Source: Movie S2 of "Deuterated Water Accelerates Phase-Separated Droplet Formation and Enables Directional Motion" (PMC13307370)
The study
The authors make cell-free, synthetic phase-separated droplets from an anionic macrocycle (TAM), an aldehyde-modified cationic surfactant (CS-CHO) and benzylamine, and test how heavy water (D2O) versus light water (H2O) affects droplet formation and motion. No cells or organisms are present.

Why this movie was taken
It is the control without an isotope gradient. Both wells hold the same D2O sample, D3.75-15-15 (3.75 mM TAM, 15 mM CS-CHO, 15 mM benzylamine). Laser confocal imaging shows the tunnel joining the left and right wells, where the two fluids meet. The left sample carries the hydrophilic dye methylene blue (blue); the right sample carries the hydrophobic dye Nile red (red), which stains droplets. Single panel; 100 frames, about 3 s apart, over about 5 min by the printed clock. Printed scale bar 10 µm (very short on screen).

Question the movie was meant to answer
How do the two dyed fluids and any droplets move in the tunnel when both sides contain the same D2O sample?

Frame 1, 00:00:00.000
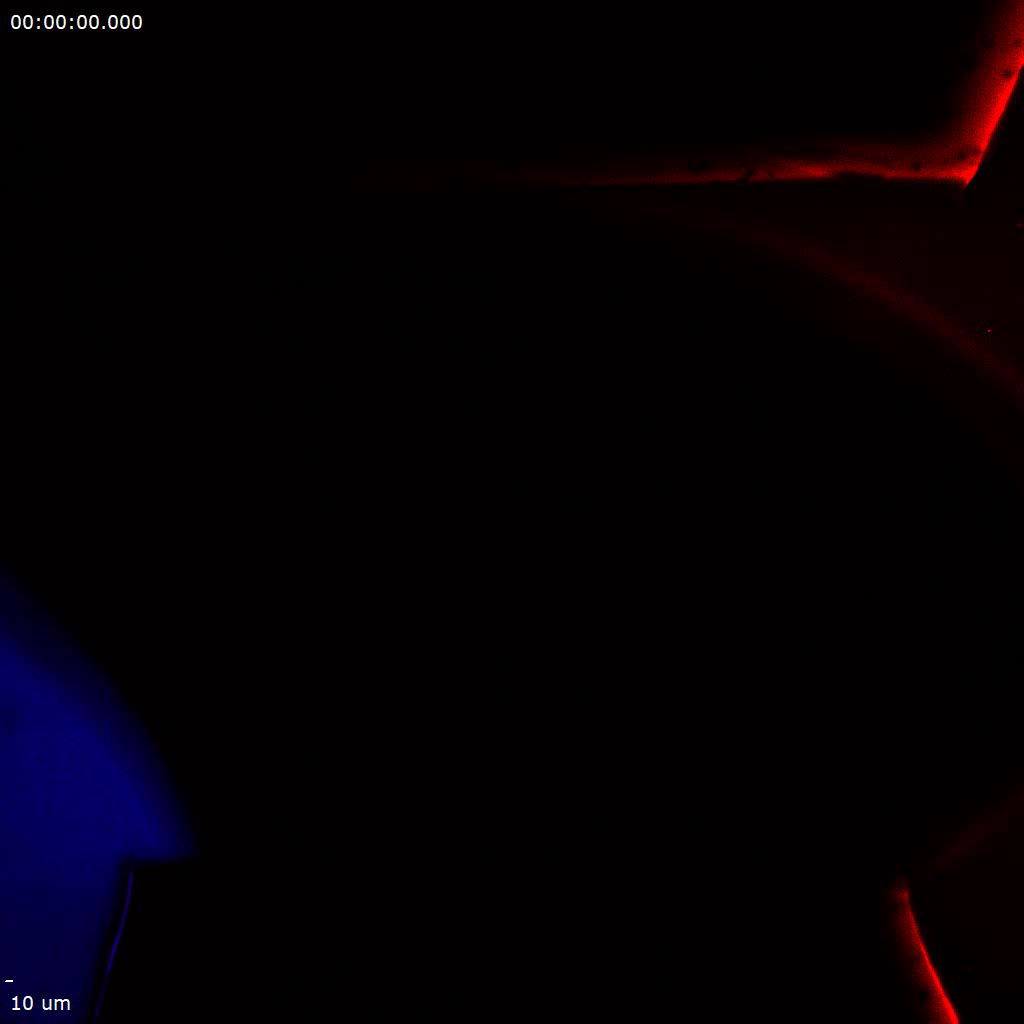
The system is a cell-free mixture that can build droplets from small molecules. The aldehyde surfactant CS-CHO probably condenses with benzylamine into an imine, giving a more hydrophobic cation that pairs with the anionic macrocycle TAM. Charge attraction and the hydrophobic effect can then drive these assemblies out of the water as a dense phase. D2O forms somewhat stronger hydrogen bonds than H2O, so it could shift this balance. Here both wells hold the same D2O sample, so any flow or droplet movement must come from something other than an isotope difference, such as capillarity, filling pressure, evaporation, diffusion or the dyes themselves.

The two samples have not yet met. Methylene blue marks the left fluid, which ends in a curved front at the lower tunnel mouth, while the right fluid carries only faint Nile red behind its own curved edge, reaching farthest along the upper wall. These edges look like menisci, so the dark tunnel between them is probably still air, although undyed liquid would look equally dark. Nile red is brightest along the right-hand walls, probably because this hydrophobic dye, or droplet material carrying it, collects on or in the wall. One tiny speck in the right fluid may be a droplet; no droplet population is resolved.

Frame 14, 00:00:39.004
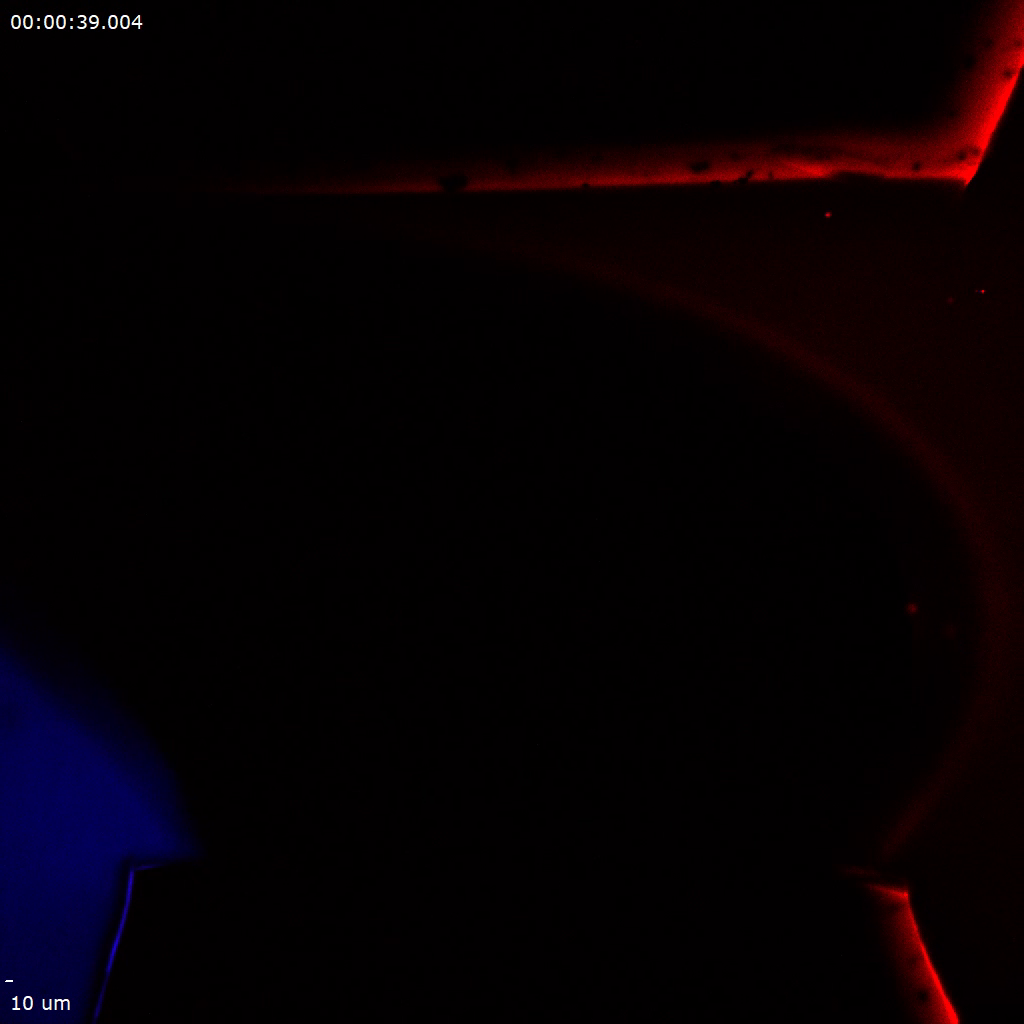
The right sample is creeping into the tunnel, led by its edges along the walls, as expected for capillary wetting, perhaps helped by a small pressure difference. Its curved front keeps its shape while advancing leftward, most clearly along the upper wall, and Nile red now passes the lower corner too. This steady motion supports a liquid–air meniscus rather than dye diffusing through still liquid. The methylene blue front does the opposite: it stays pinned at its lower corner but draws back roughly 70 µm higher up, flattening its bulge. Identical D2O samples can therefore move in unequal and even opposite ways, each away from its own starting meniscus, without an isotope gradient.

A few Nile red specks, probably droplets, drift inward. One near the upper wall moves roughly 10 µm/s, consistent with being carried by inflow. Another keeps pace ahead of the faint curved band, so that band may not mark the liquid's true edge; the meniscus probably slopes in depth. Nile red also spreads along and into the upper wall ahead of the front, probably by wicking or dye uptake.

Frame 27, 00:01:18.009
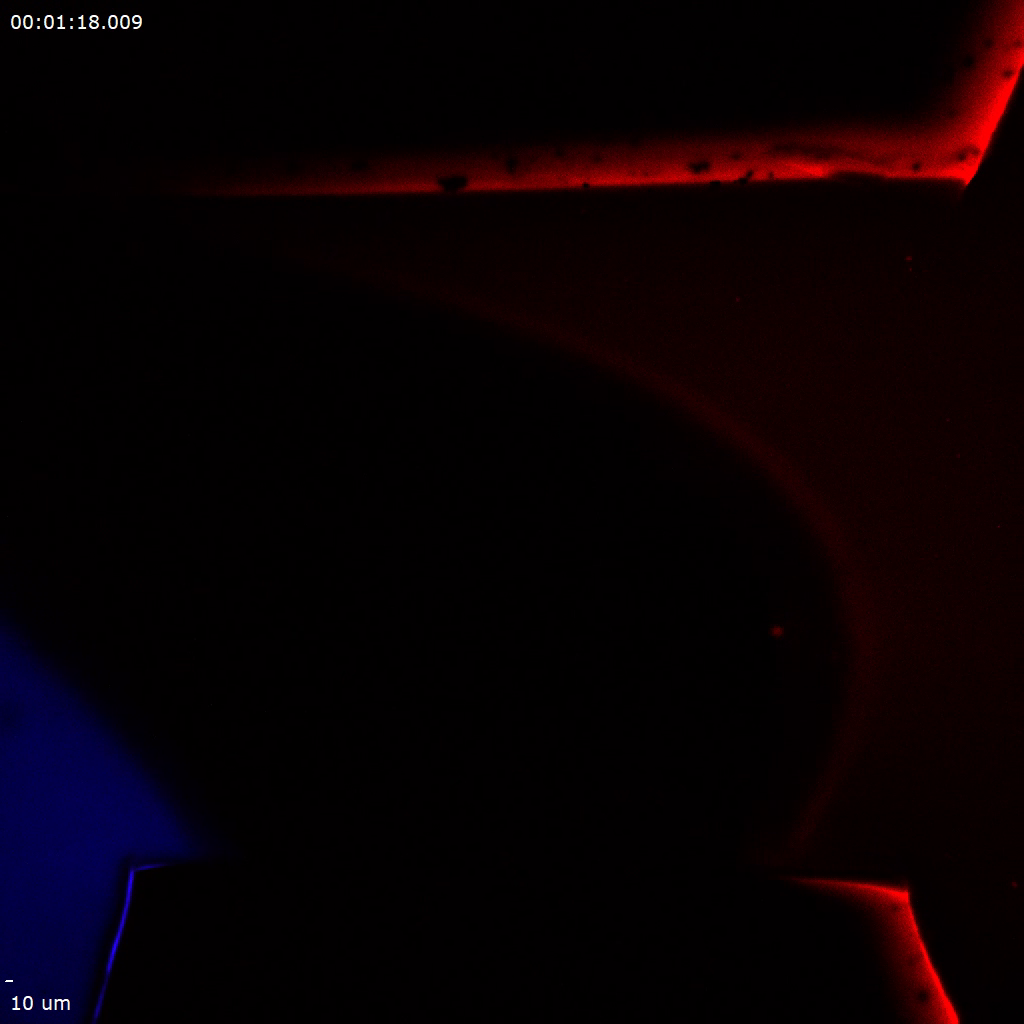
The right sample keeps filling the tunnel by what is probably capillary wetting, with any pressure difference still unmeasured. Its Nile red-stained front moves in at about 4–5 µm/s at mid-tunnel but at nearly 8 µm/s in the wedge beside the upper wall, so the curved meniscus becomes more lopsided. Nile red also extends along both walls with the contact lines, probably as dye or droplet material enters newly wetted wall.

Sparse specks, probably droplets, stream the same way at roughly 8–13 µm/s, faster than the mid-tunnel front. Inflow could do this by running fastest away from the surfaces and converging into the upper wedge. One close pair separates rather than merging, probably through shear, and specks fade as they likely leave the focal plane. The speck ahead of the band still keeps its distance, so it may ride on the sloping interface.

The methylene blue front stops retreating by about 0:57 and then creeps roughly 25 µm back into the gap, still pinned at its corner. Both samples are now closing on the gap from opposite sides. They have not met in view, so directed motion here requires neither mixing nor an isotope gradient.

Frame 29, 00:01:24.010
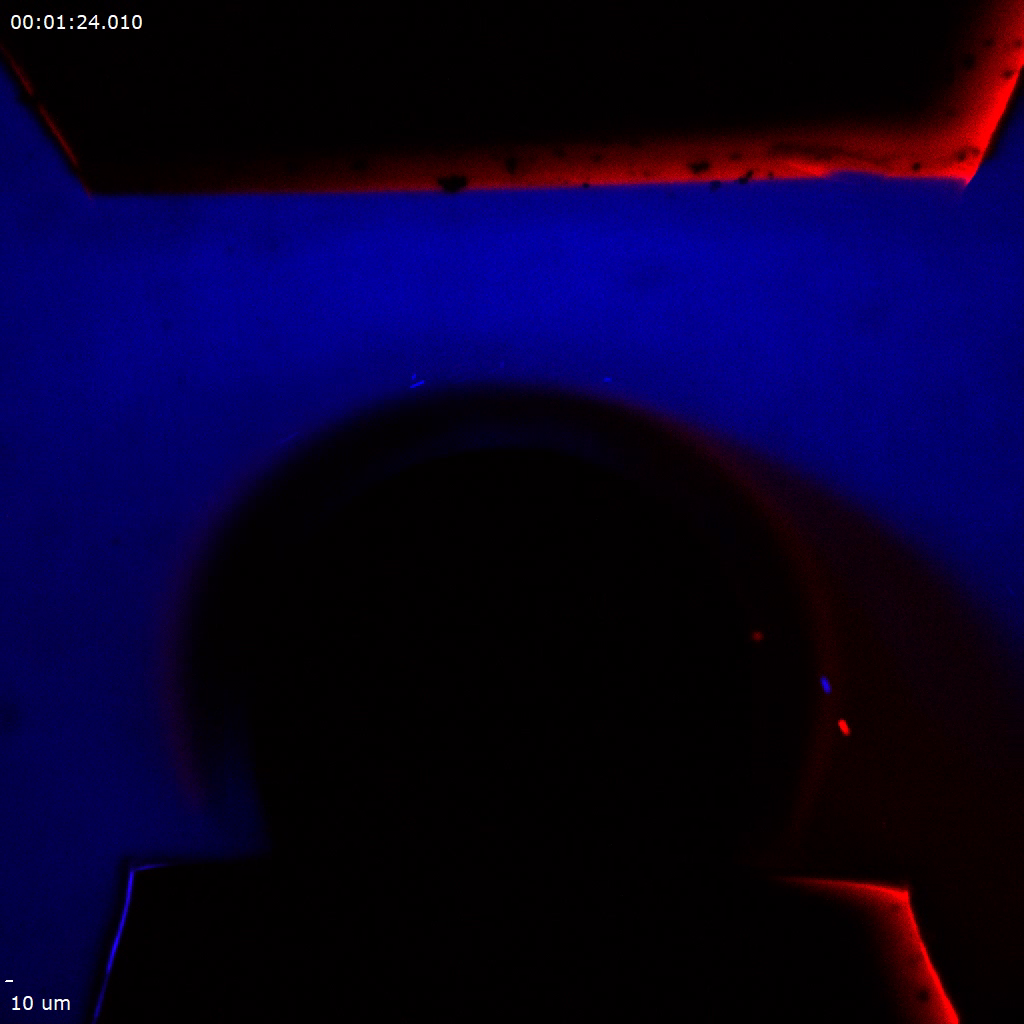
The two samples have joined along the upper wall, and methylene blue-stained fluid surges into the right side. The junction forms between 1:18 and 1:21: by 1:21 a tongue already spans the roughly 1.1 mm tunnel, so it moves at least 300 µm/s, far beyond what dye diffusion could cover. This is bulk flow, probably driven by a difference in fill height or meniscus pressure once liquid bridged the gap. Identical D2O samples can thus produce strong flow toward the right without an isotope gradient.

The dark region rounds up from its left end and by 1:24 forms a dome on the lower wall, as surface tension would shape trapped air, strongly supporting the air-gap reading. Nile red-stained fluid now persists mainly beside the bubble's right flank, sheltered from the stream, while the upper wall keeps its stain, consistent with uptake.

Nile red streaks, probably fast droplets, line the bubble's upper edge at 1:21. At 1:24 streaks at the crown carry methylene blue, and a bright, elongated droplet on the right flank appears in both dyes at slightly displaced positions, as if it moved between the two dye scans. The speck inside the dark region still creeps leftward at about 4 µm/s, so it probably sits on the interface or a surface film.

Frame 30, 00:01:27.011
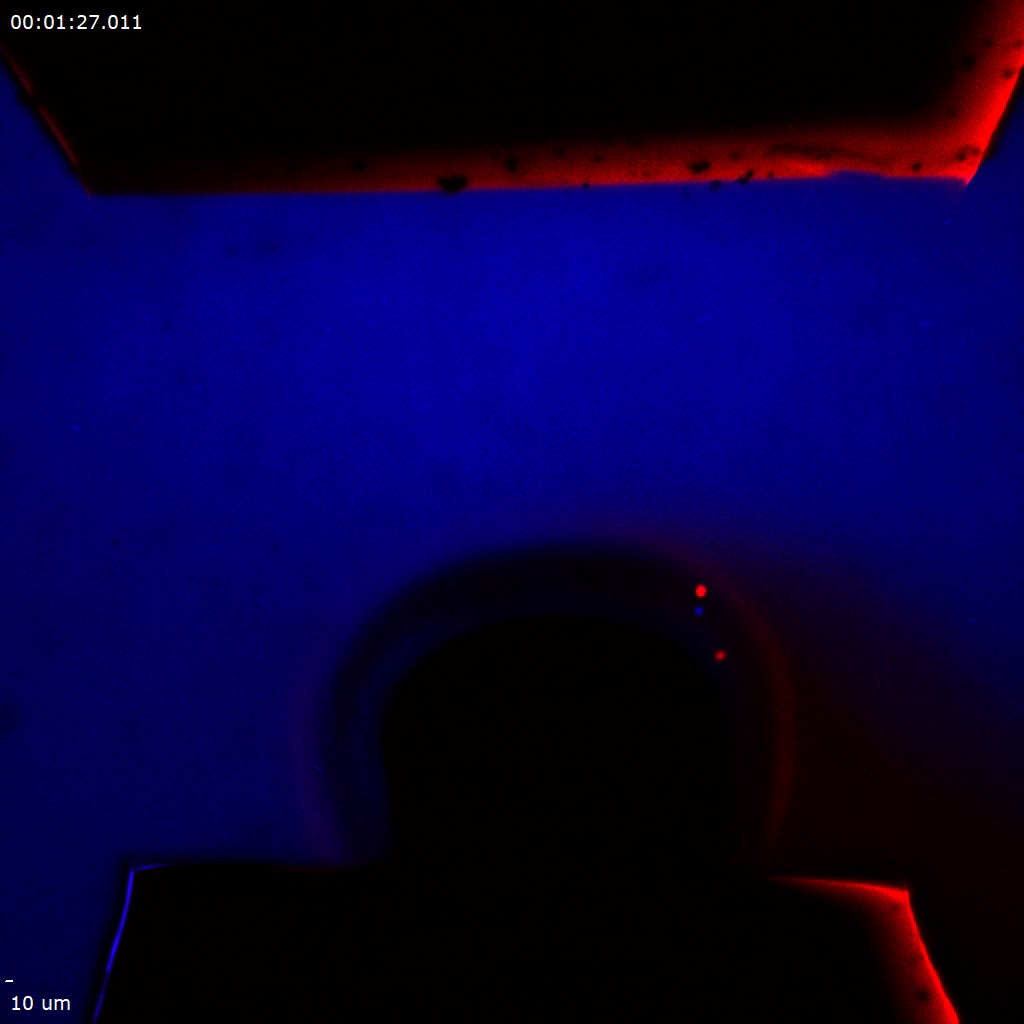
The joined liquid is now closing in on the air pocket, probably because surface tension pulls its curved interface tighter. Within 3 s its dark core shrinks by more than half in area: the crown drops about 200 µm and the left flank's rim moves in about 175 µm, but the sheltered right flank only about 60 µm. Dissolution should be far too slow for this, so the pocket is probably not sealed. Air may be leaving above or below the focal plane, or the sloping interface may be shifting in depth.

A faint Nile red rim travels with the interface, even on the side facing methylene blue-stained fluid, so dye or surfactant-rich material probably collects there. The slow speck now moves inward at about 17 µm/s, matching the retreating right flank and supporting attachment to the interface. A brighter droplet also lies just inside the rim near the crown. If it is the one seen on the right flank at 1:24, it climbed roughly 260 µm along the interface in 3 s; its two dye images are again displaced, now in the direction the crown is retreating, so the contracting interface probably carries it.

Methylene blue-stained fluid pushes farther around the right flank, where its blurred border with Nile red-stained fluid suggests mixing.

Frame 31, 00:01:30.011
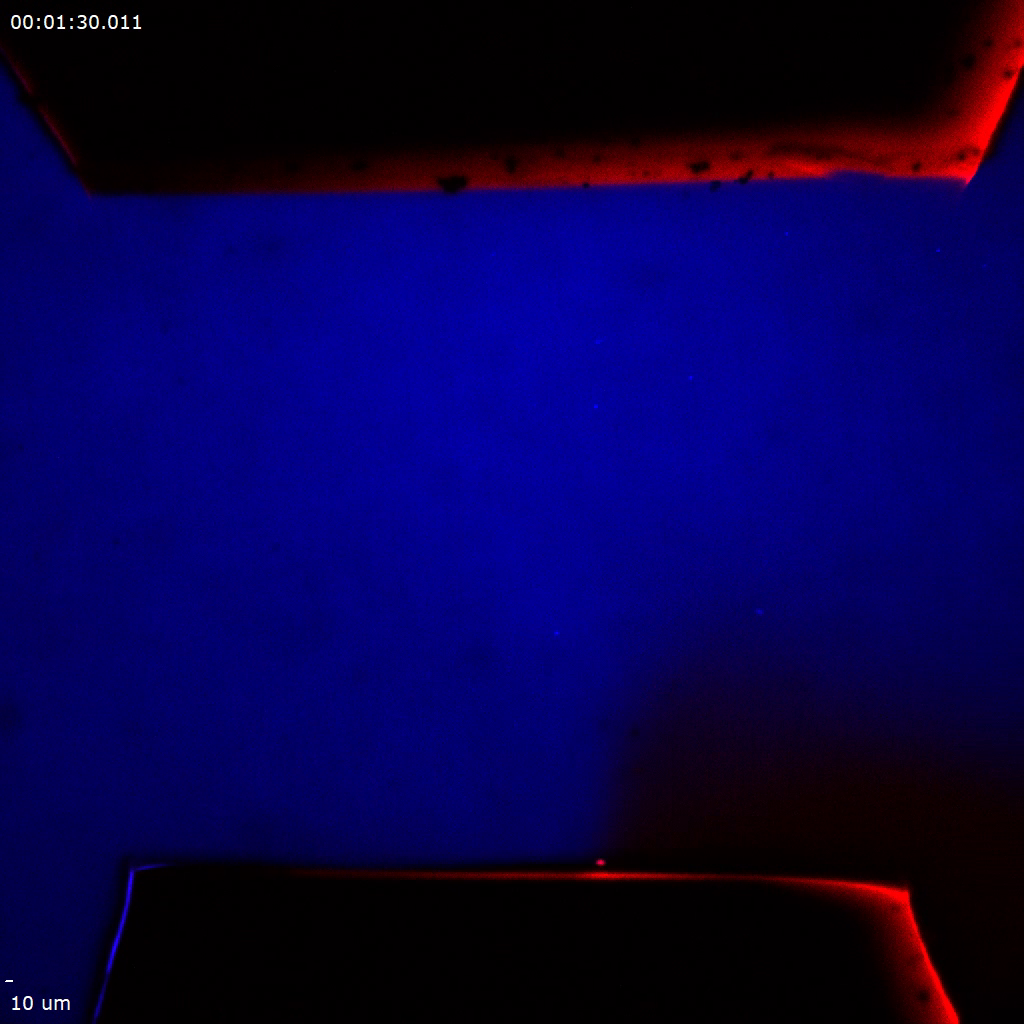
The air pocket is gone from the focal plane, and liquid fills the tunnel. Losing the rest of it within 3 s strengthens the case that air escaped above or below, or that liquid closed over this plane, rather than that the air dissolved. Fluid was drawn in from both sides: along the lower wall, methylene blue-stained fluid advances roughly 340 µm rightward and Nile red-stained fluid about 220 µm leftward, until they meet near the middle. This brief leftward movement of the right sample probably reflects pocket closure, not attraction toward the other fluid.

The Nile red rim has vanished, and the newly wetted lower wall carries a thin Nile red line, brightest beside one speck where the fluids meet. The shrinking interface probably gathered dye or droplet material and left it there; the speck may be one of the earlier pair, though this gap is too long to trace it. The border between the fluids is blurred but still distinct, so mixing remains incomplete.

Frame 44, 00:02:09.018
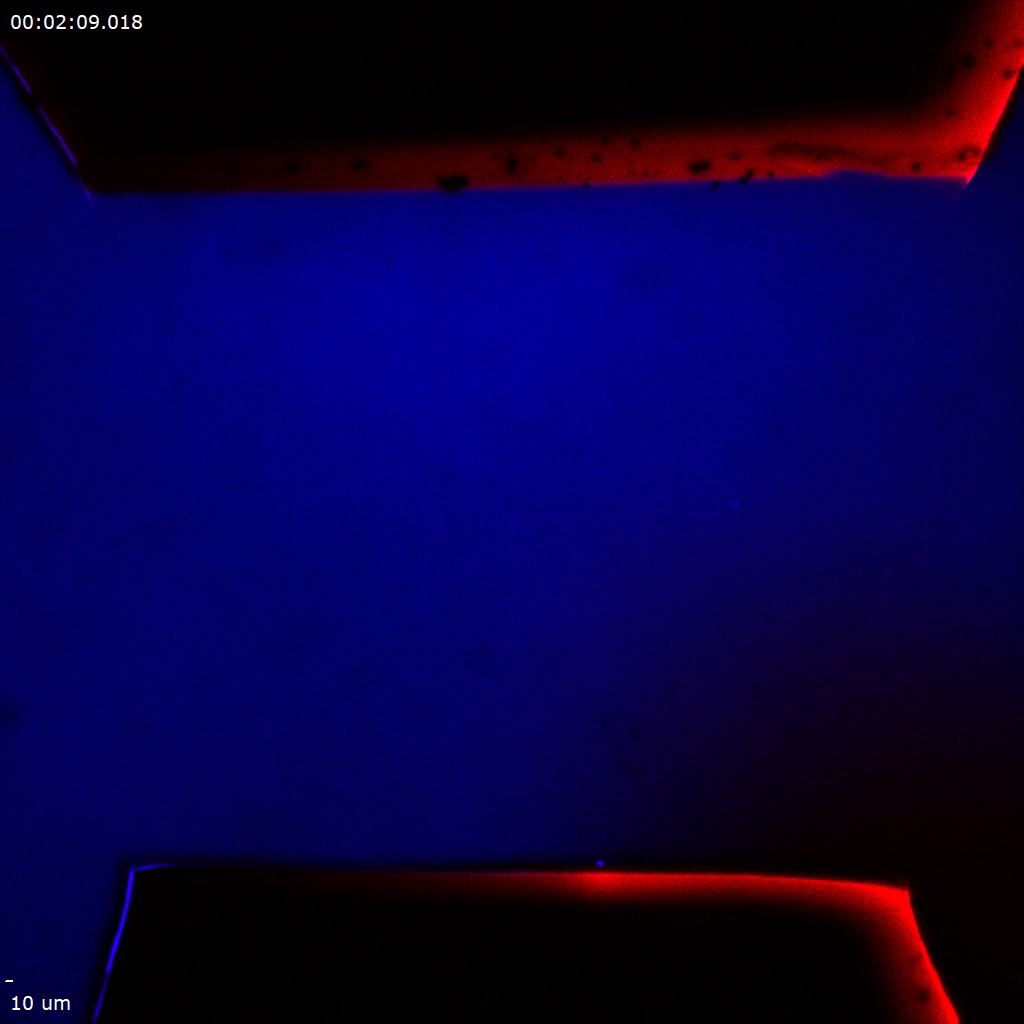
With the air gap gone, the joined fluids lose their remaining flow over about half a minute, and the methylene blue and Nile red regions then mainly interdiffuse. Their border stays near mid-tunnel, moving only about 50 µm rightward, but its main transition widens from under 200 µm to almost 400 µm, about what small-molecule diffusion should give in 39 s.

Several methylene blue-stained specks, probably droplets, trace the dying flow. A group in the upper half of the tunnel moves toward the lower wall at up to about 8 µm/s, slowing until its last visible member nearly stops by 1:57. Another on the right shifts leftward at first, then drifts toward the upper wall at about 4 µm/s, slowing to about 3. Opposite paths that decelerate fit a decaying circulation, not a sustained pull toward either well.

The speck beside the lower wall stays put but changes dye, losing most Nile red over about 20–30 s while methylene blue signal nearly triples. The wall beside it glows with Nile red, and the stain deepens along the wall, so the hydrophobic dye is probably leaving the speck for the wall material. Cationic methylene blue may enter by pairing with anionic TAM. Photobleaching could contribute to the loss. Dye identity therefore does not reliably reveal a droplet's origin.

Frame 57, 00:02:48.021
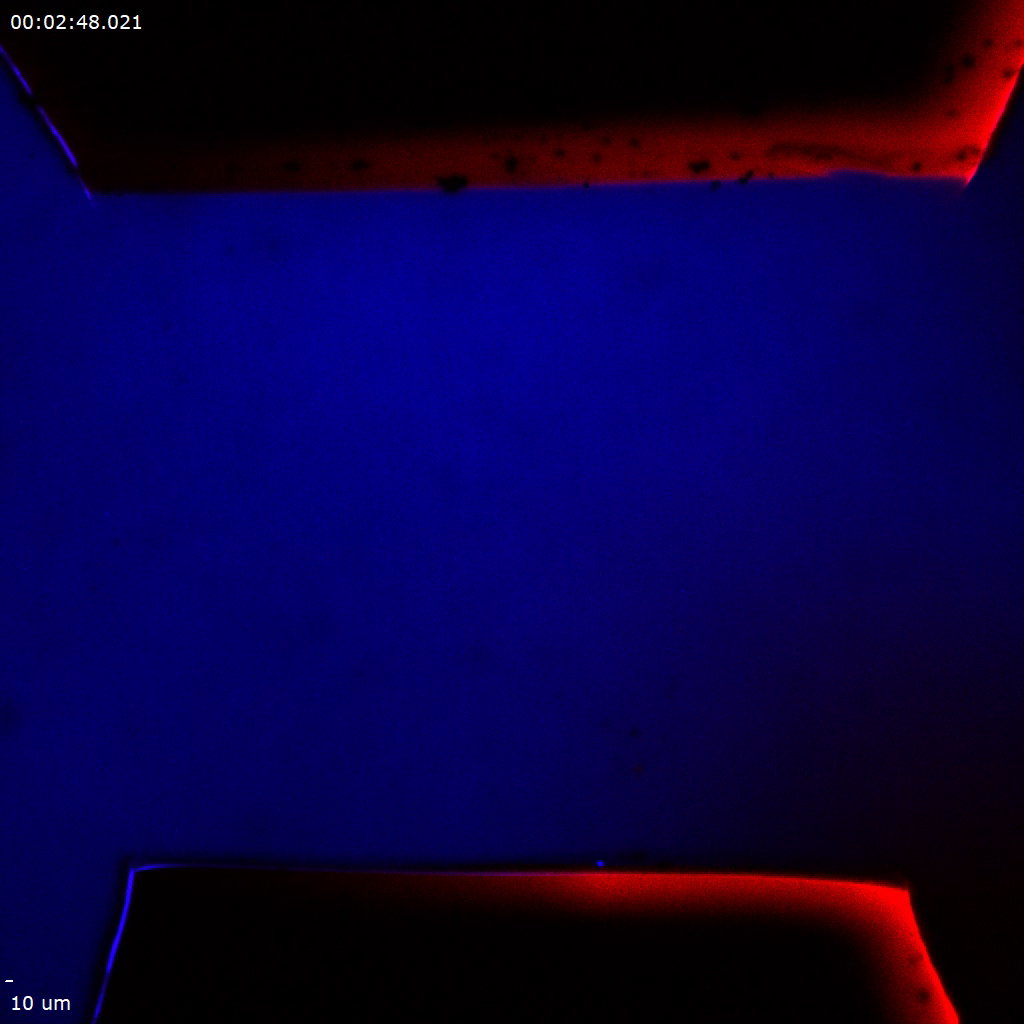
The joined fluids keep interdiffusing, and methylene blue is now filling the last Nile red-side pocket by the lower right mouth, where its signal roughly doubles. The border has softened into a gradient several hundred micrometres wide, roughly the reach of a small dye over this time. Meanwhile, methylene blue falls by about a fifth near the upper right mouth, so the gradient becomes more upright. Diffusion into the right well could explain this, though weak circulation may contribute.

Nile red fades from the fluid in that pocket but penetrates deeper into the lower wall, where the bright patch beside the pinned speck blurs into the surrounding stain. This strengthens the view that the wall takes up the hydrophobic dye and lets it diffuse slowly inside. Methylene blue also brightens along the left edge of the upper wall while the nearby fluid stays level, so this cationic dye is probably collecting at the wall surface. The pinned speck stays fixed and keeps its methylene blue signal.

The speck drifting toward the upper wall fades by about 2:20, probably leaving focus, and only two faint new ones come into view at the end. No droplets stream toward either well, as expected without an isotope gradient, but so few are resolved that this is weak evidence.

